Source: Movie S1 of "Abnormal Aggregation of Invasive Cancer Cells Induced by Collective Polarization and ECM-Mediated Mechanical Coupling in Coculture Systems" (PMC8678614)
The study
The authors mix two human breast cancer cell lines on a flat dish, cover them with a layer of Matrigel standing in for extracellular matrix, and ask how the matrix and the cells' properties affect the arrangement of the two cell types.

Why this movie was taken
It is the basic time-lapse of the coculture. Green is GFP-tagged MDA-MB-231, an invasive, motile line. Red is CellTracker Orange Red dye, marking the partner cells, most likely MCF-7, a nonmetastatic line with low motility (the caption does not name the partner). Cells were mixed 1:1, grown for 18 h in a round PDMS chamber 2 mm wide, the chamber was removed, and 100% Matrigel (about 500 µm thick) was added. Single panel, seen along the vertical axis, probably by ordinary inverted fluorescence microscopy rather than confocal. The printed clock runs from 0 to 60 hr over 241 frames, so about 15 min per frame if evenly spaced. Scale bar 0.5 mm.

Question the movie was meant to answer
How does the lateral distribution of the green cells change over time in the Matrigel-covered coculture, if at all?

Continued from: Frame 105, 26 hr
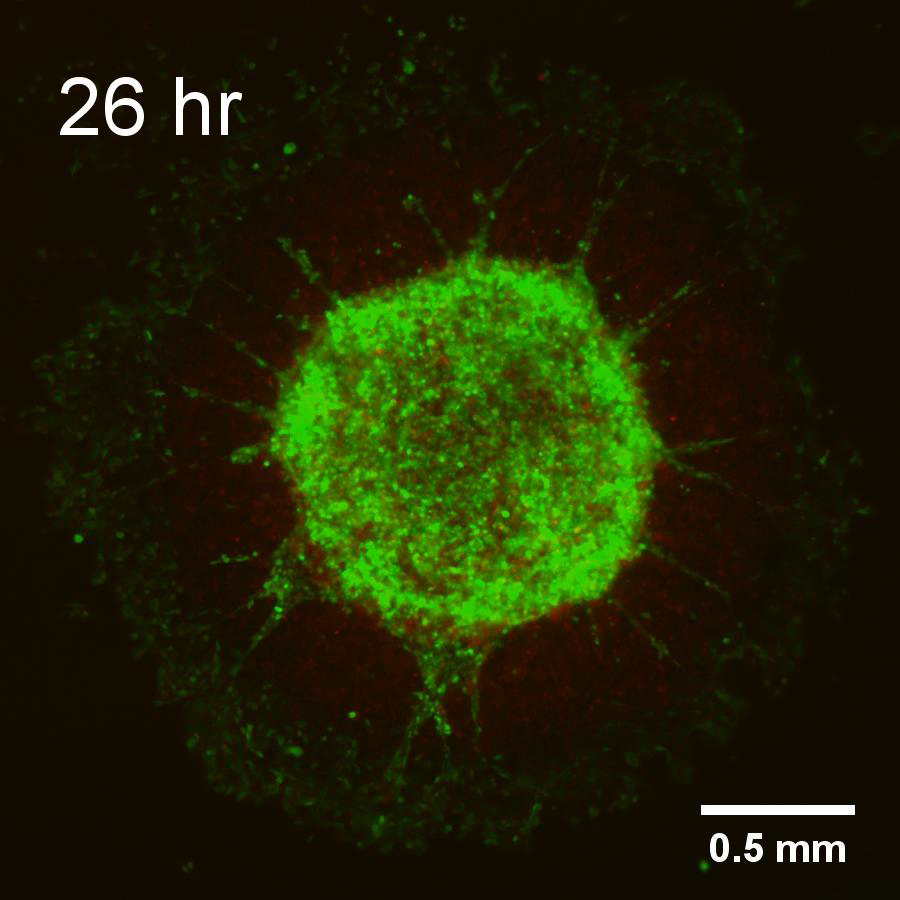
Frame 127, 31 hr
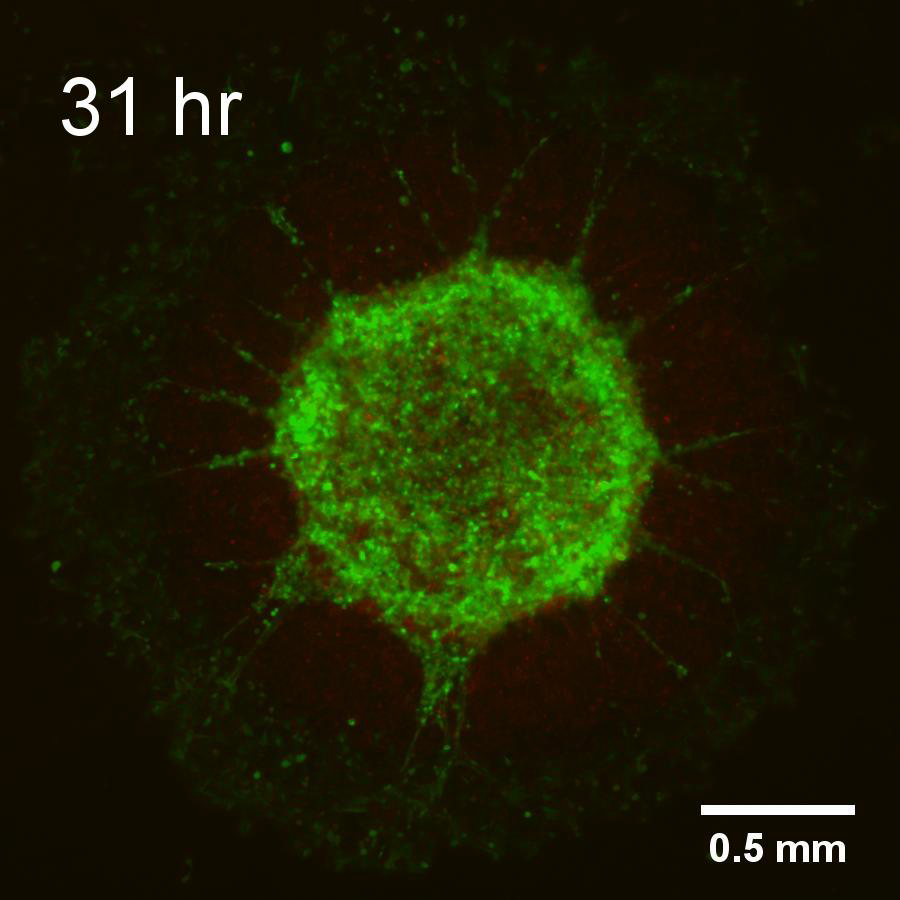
The MDA-MB-231 core is stalled, while cells on several strands move outward. The core stays about 1.25 mm across over 5 h, with corners and marginal patches in place, so contraction and resistance are probably near balance.

At the upper left, a GFP clump shifts about 0.1 mm toward the fringe, leaving only a faint link to the core. Knots on upper strands also move outward or stretch into chains, and a left-side knot lengthens. MDA-MB-231 cells may be crawling along tracks of cells or aligned matrix, or being pulled by fringe cells. This weakens my 25 hr reading of the knots as cells pulling in after losing links; some strands were probably still connected or regrowing. The bottom strands still gather into a thick stalk.

The fringe thins and edges outward at the left and bottom, consistent with dispersal, though GFP dims generally. The centre now looks dimmer than the margin, but the lasting ring argues for uneven thickness more than new sorting. Partner dye remains within the core.

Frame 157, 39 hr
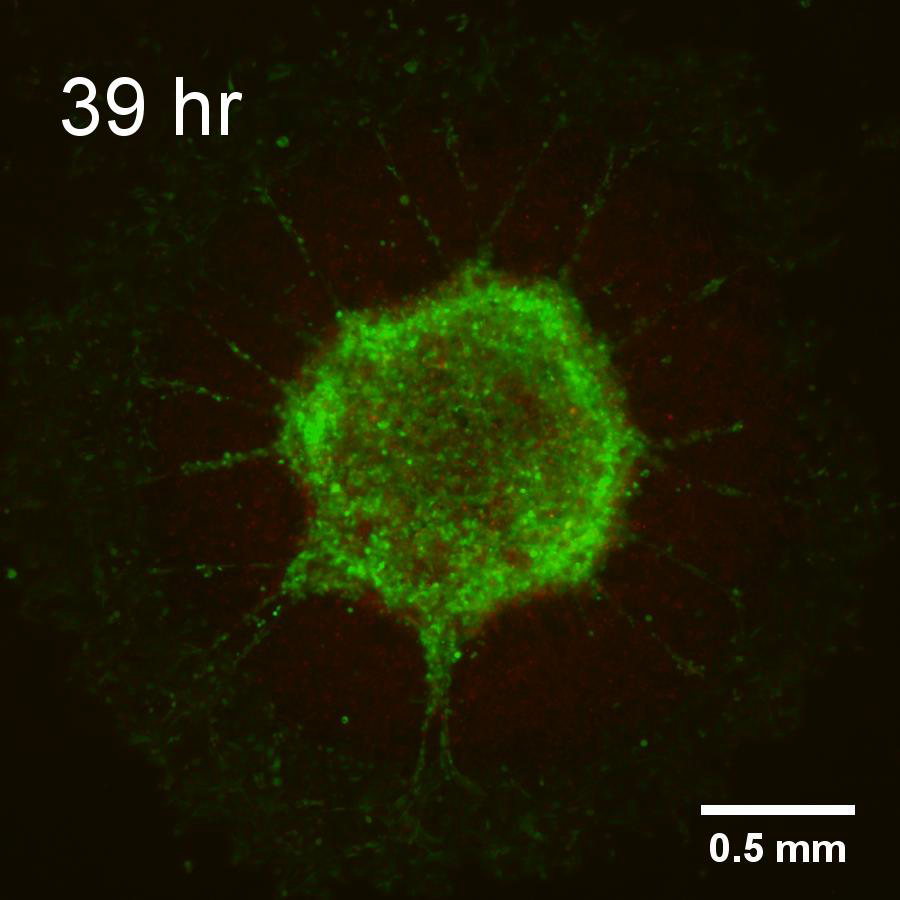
The MDA-MB-231 core has resumed slow tightening, from about 1.25 to 1.15 mm across, chiefly at the right and upper margins. The pace builds gradually and settles near 13 µm of diameter per hour from about 34 hr, so the 31 hr standstill was a pause rather than a final balance. Loosely webbed cells at the lower-left corner compact into a dense, pointed edge, and the bottom strands zip into a narrower stalk, as expected if contraction gathers cells onto a few loaded tracks.

Other MDA-MB-231 cells keep moving away. The upper-left clump stretches into a radial chain, and knots on the left and upper-right strands move outward by about 0.1 mm, although the right strand's tip makes no net advance. One bright cell in the left fringe travels about 0.14 mm outward, roughly 19 µm/h, which fits crawling, though neighbours could carry it. Contraction and dispersal thus probably operate together, depending on local contacts.

The right marginal band becomes narrower and sharper as the core's edge retracts, probably through crowding. Partner dye persists inside, so sorting remains incomplete.

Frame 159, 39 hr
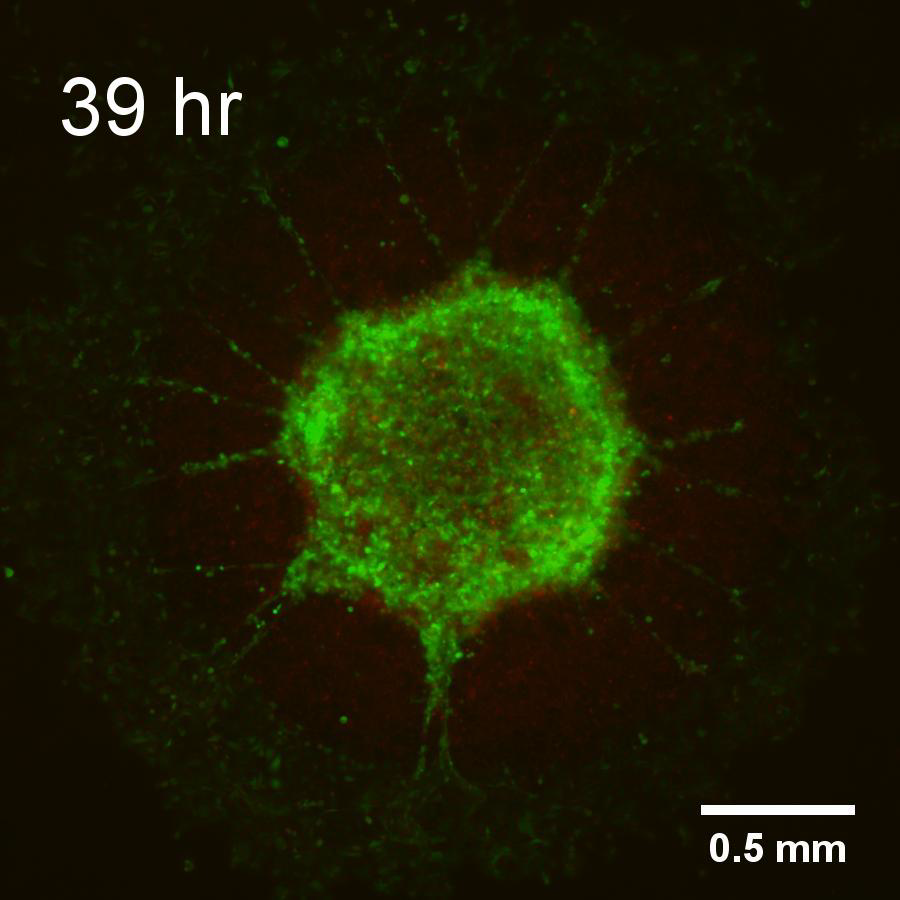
The coculture essentially holds its arrangement over this interval of about half an hour. The MDA-MB-231 core stays about 1.15 mm across, and the lower-left point, the bottom stalk and the other main strands keep their attachments. This does not show that the tightening seen since 35 hr has stopped, because at that pace the margin would move only a few micrometres.

A bright cell in the far-left fringe shifts roughly 10 µm farther outward. That would match the 19 µm/h estimated earlier and fits continued crawling, although the step is close to what this view can resolve. Individual fringe cells can therefore probably move measurably while the packed core appears still, as expected if crowding and shared load restrain the cells inside it.

GFP cells in the core keep their patches and are as distinct as before, so no rearrangement or merging can be read here. Partner dye persists among them.

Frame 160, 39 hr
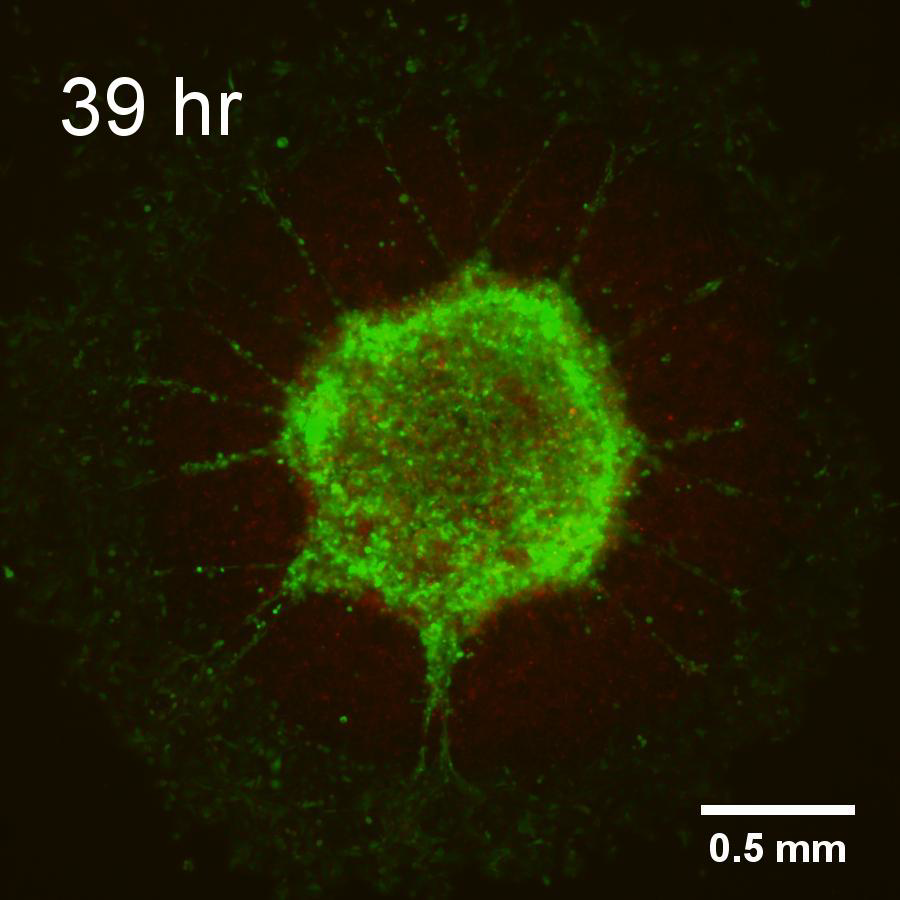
The coculture holds its arrangement over this interval, which is under an hour by the clock. The MDA-MB-231 core stays about 1.15 mm across, and the lower-left point, bottom stalk and radial strands keep their attachments. Individual bright cells and small partner-rich gaps inside the core also keep their places, so its packed cells are trading neighbours too slowly to show here. That fits crowding and shared load restraining them, but slow tightening at the pace seen since 35 hr would be just as invisible. The bright far-left fringe cell makes no clear further advance, which neither supports nor contradicts steady crawling over so short a time.

GFP brightens across the core, most obviously in the marginal patches, without those patches moving or the outline shrinking. A change in focus or exposure explains this better than new crowding or GFP synthesis. Partner dye remains visible inside, so sorting is still incomplete in projection.

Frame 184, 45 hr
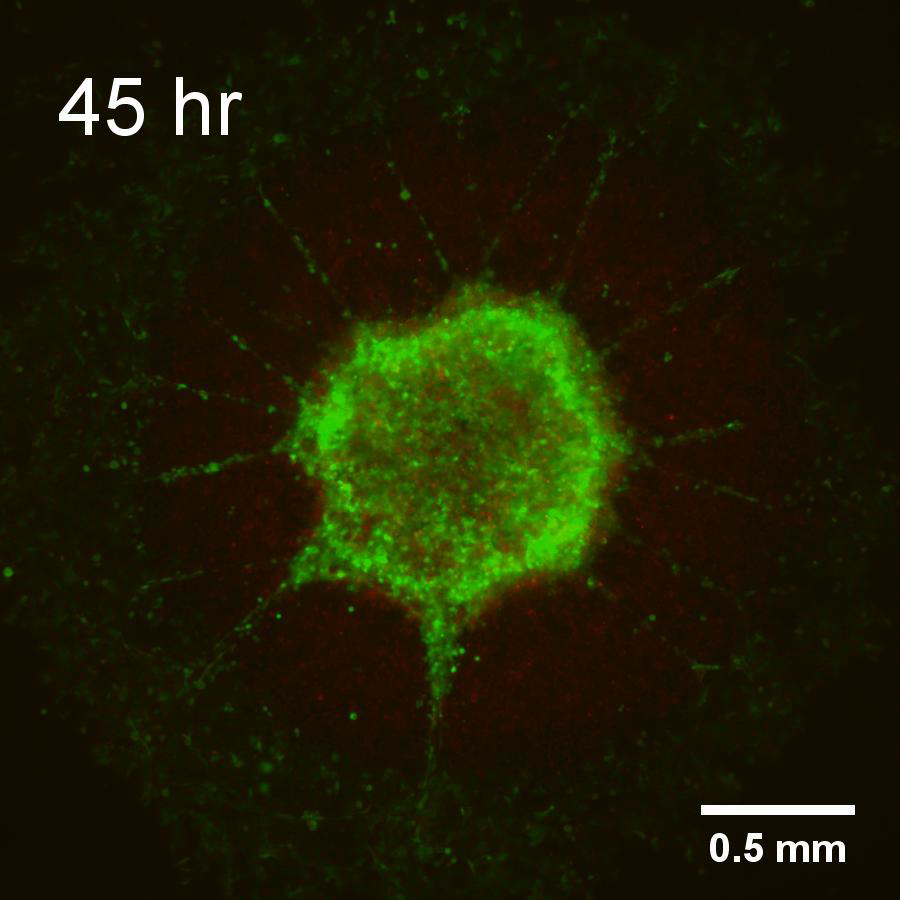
The MDA-MB-231 core keeps tightening slowly and probably under tension. It narrows from about 1.15 to 1.05 mm across, with the left, upper and right margins drawing in by roughly 30-50 µm each. The lower-left point and the base of the bottom stalk hardly move, so the margins between them look more scalloped. That fits a contractile sheet pulling against its strongest anchors. The two thin legs below the stalk become one, probably by zipping together, though one may have detached.

Other cells still head outward. The cell leading the upper-right strand advances about 0.06 mm, and the left strand's chain lengthens by a similar amount. Just above the lower-left point, a strand's cell cluster loses its link to the core and runs about 0.18 mm into the fringe, near 35 µm/h. Knots on the upper-left strand instead move inward by some 0.08 mm, so strands are stretched rather than emptied one way. One upper strand largely vanishes while its outer cells remain, suggesting another lost link.

The far-left fringe cell moves out by about 30 µm, then returns near its start, so my steady-crawling reading was too strong; its movement is intermittent. Partner dye persists inside, so sorting remains incomplete.

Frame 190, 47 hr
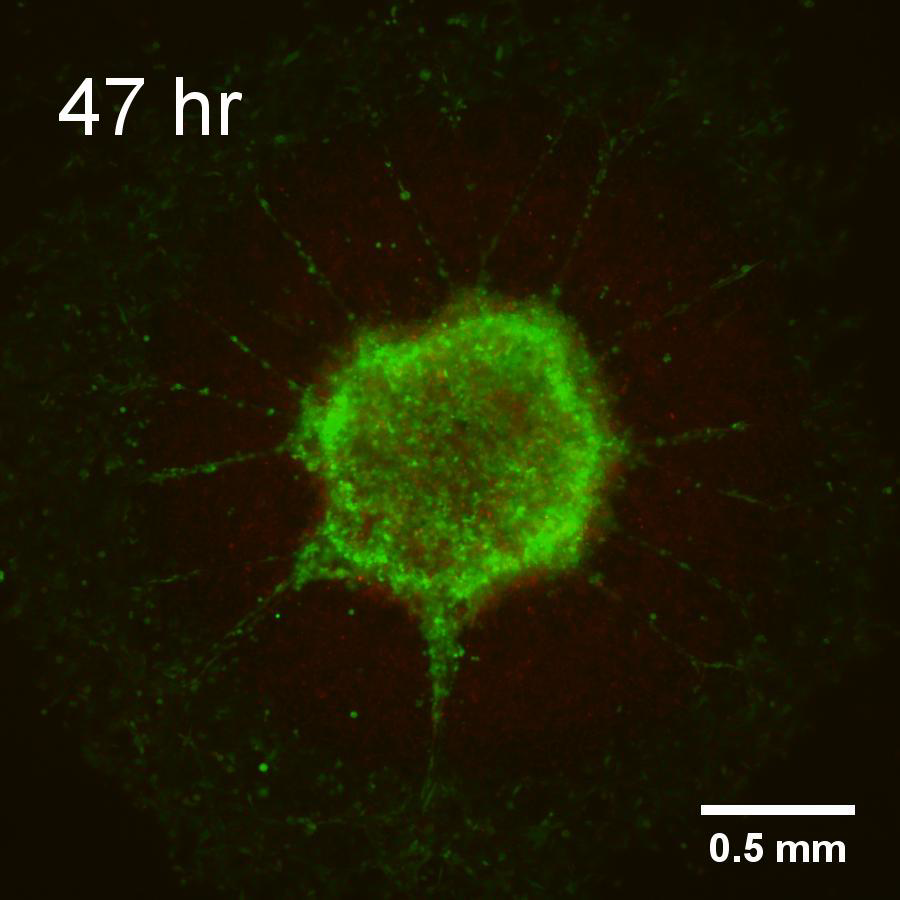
The MDA-MB-231 core barely changes while cells at the outer ends of several strands keep heading away from it. Over roughly an hour and a half the core stays about 1.05 mm across, and its lower-left point and bottom stalk hold; any tightening is too small to resolve. Its marginal GFP dims without rearrangement, probably through focus or exposure.

The elongated cell leading the upper-right strand advances roughly 60 µm, about 40 µm/h and several times its earlier average. The left strand's outer end extends about 30 µm as its knot spreads into a thinner chain, and the right strand's tip gains about 25 µm. By contrast, knots and round cells on or beside the upper-left strands stay in place. If the core were simply paying out cells, whole strands should shift, so leading cells are probably crawling on their own traction, stretching or drawing followers behind them.

The far-left fringe cell also moves outward by about 20 µm or slightly more, to the limit of the view, supporting intermittent motility. Partner dye persists within the core.

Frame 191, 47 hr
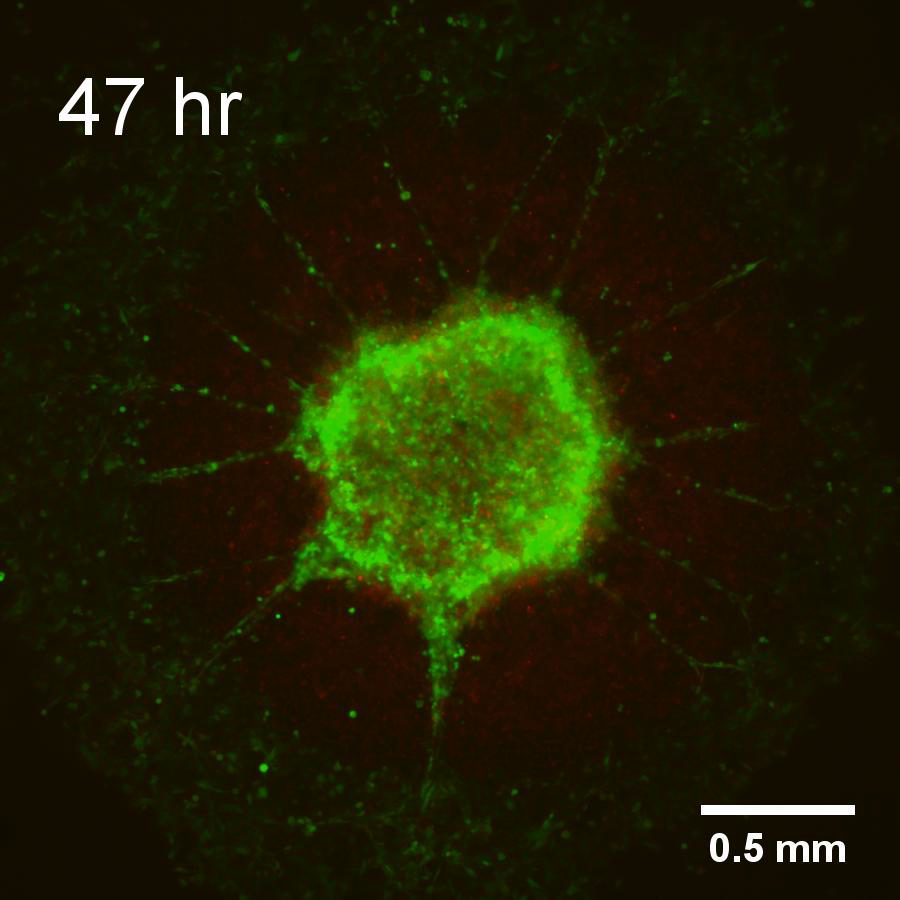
The coculture essentially holds its arrangement over this interval, which is under an hour by the clock. The MDA-MB-231 core stays about 1.05 mm across, and its scalloped margin, lower-left point and bottom stalk keep their shapes. Small partner-rich gaps inside it also persist, so the packed cells show no resolvable exchange of neighbours. This fits crowding and shared load, but tightening at the recent pace would be too small to see.

The elongated cell leading the upper-right strand probably edges another 10–20 µm outward, and the right strand's tip looks thinner and slightly longer, while knots on the upper-left strands stay put. These small differences fit leading cells crawling independently, but are near the limit of this view.

GFP brightens across the core, most obviously in the marginal patches, reversing the last dimming without rearrangement. Focus or exposure explains this better than new stacking. Partner dye persists inside, so sorting remains incomplete in projection.

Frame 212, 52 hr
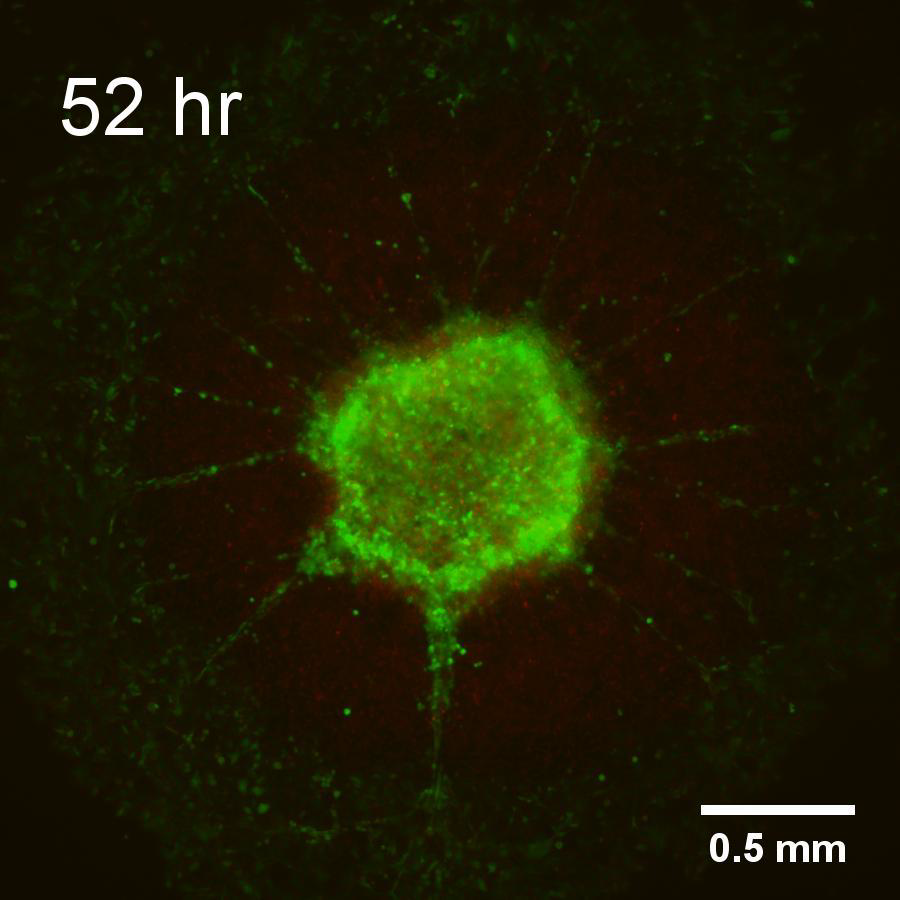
The MDA-MB-231 core keeps compacting gradually, from about 1.05 to just under 1 mm across, mainly as its upper, right and left margins draw in by roughly 30-60 µm. The lower-left corner shifts less, so the margin above it bends into a deeper notch and the corner becomes a loosely packed lobe partly left behind. The lower-left strand and bottom stalk still join the core, which fits contraction pulling against persistent anchors. The stalk's base narrows, probably as its cells are gathered into the core.

The upper-right strand's leader runs another 0.13 mm or so within about 2 h, near 60 µm/h, reaches the inner border of the fringe and then seems to round up and stop there. Elsewhere outward movement is weaker: the right strand's tip stays put and the left strand gains at most about 20 µm, while a knot on an upper-left strand slips inward. The bright far-left fringe cell reverses, moving some 30-40 µm inward. Fringe motility is therefore not simply outward dispersal.

GFP becomes more even as the margin's excess over the centre falls from about 1.7 to 1.4 times. Cells in the core blur while fringe cells stay sharp, so the centre is probably thickening out of focus. Partner dye still shows inside and just outside the core's edge, so segregation remains incomplete in projection.

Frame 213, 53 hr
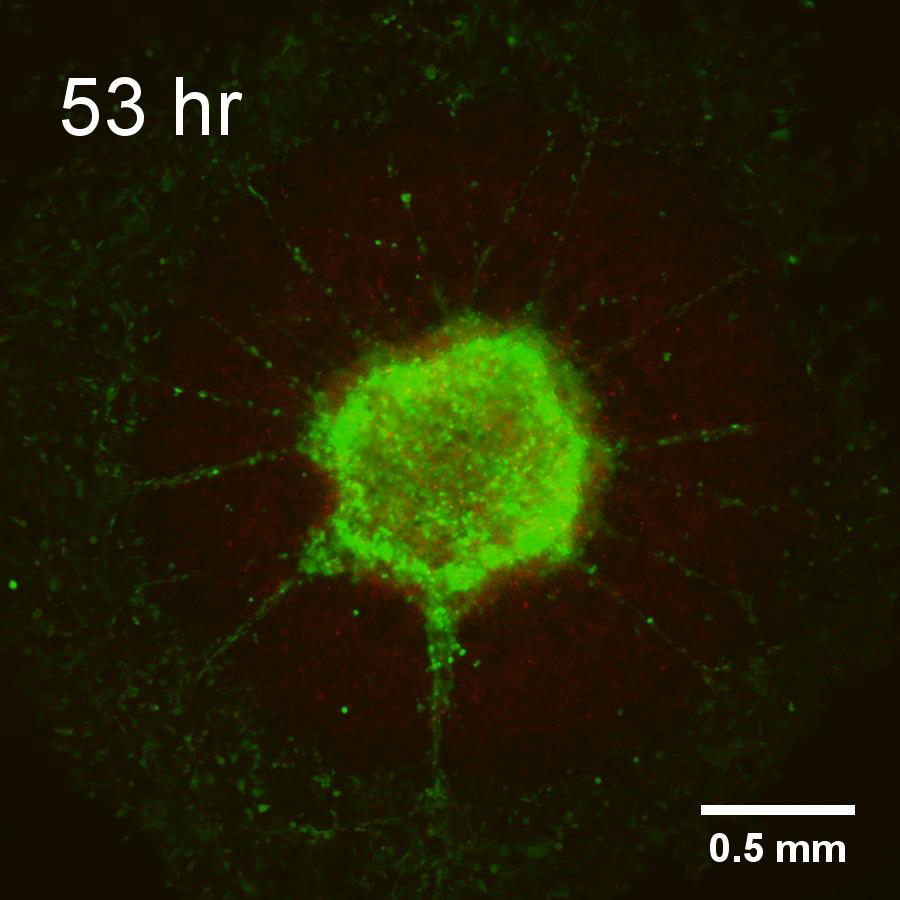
The coculture essentially holds its arrangement over this interval of about an hour or less. The MDA-MB-231 core stays just under 1 mm across, and the notch, the trailing lower-left lobe, the bottom stalk and the main radial strands keep their shapes and attachments. Most knots and round cells along the strands stay put, as does the far-left fringe cell, so its inward reversal has paused. One isolated round cell beside the stalk shifts by roughly 10 µm at most, near the limit of this view. Continued tightening at the recent pace would be too small to see, so this need not be a final balance.

GFP and partner dye brighten together across the core without rearrangement, as does the background, so exposure or display is the likely cause. The marginal ring stands out to the eye, but the margin gains nothing on the centre, so the slower evening-out of GFP noted at 52 hr still stands. Partner dye persists inside and just beyond the core's edge, so segregation is still incomplete in projection.

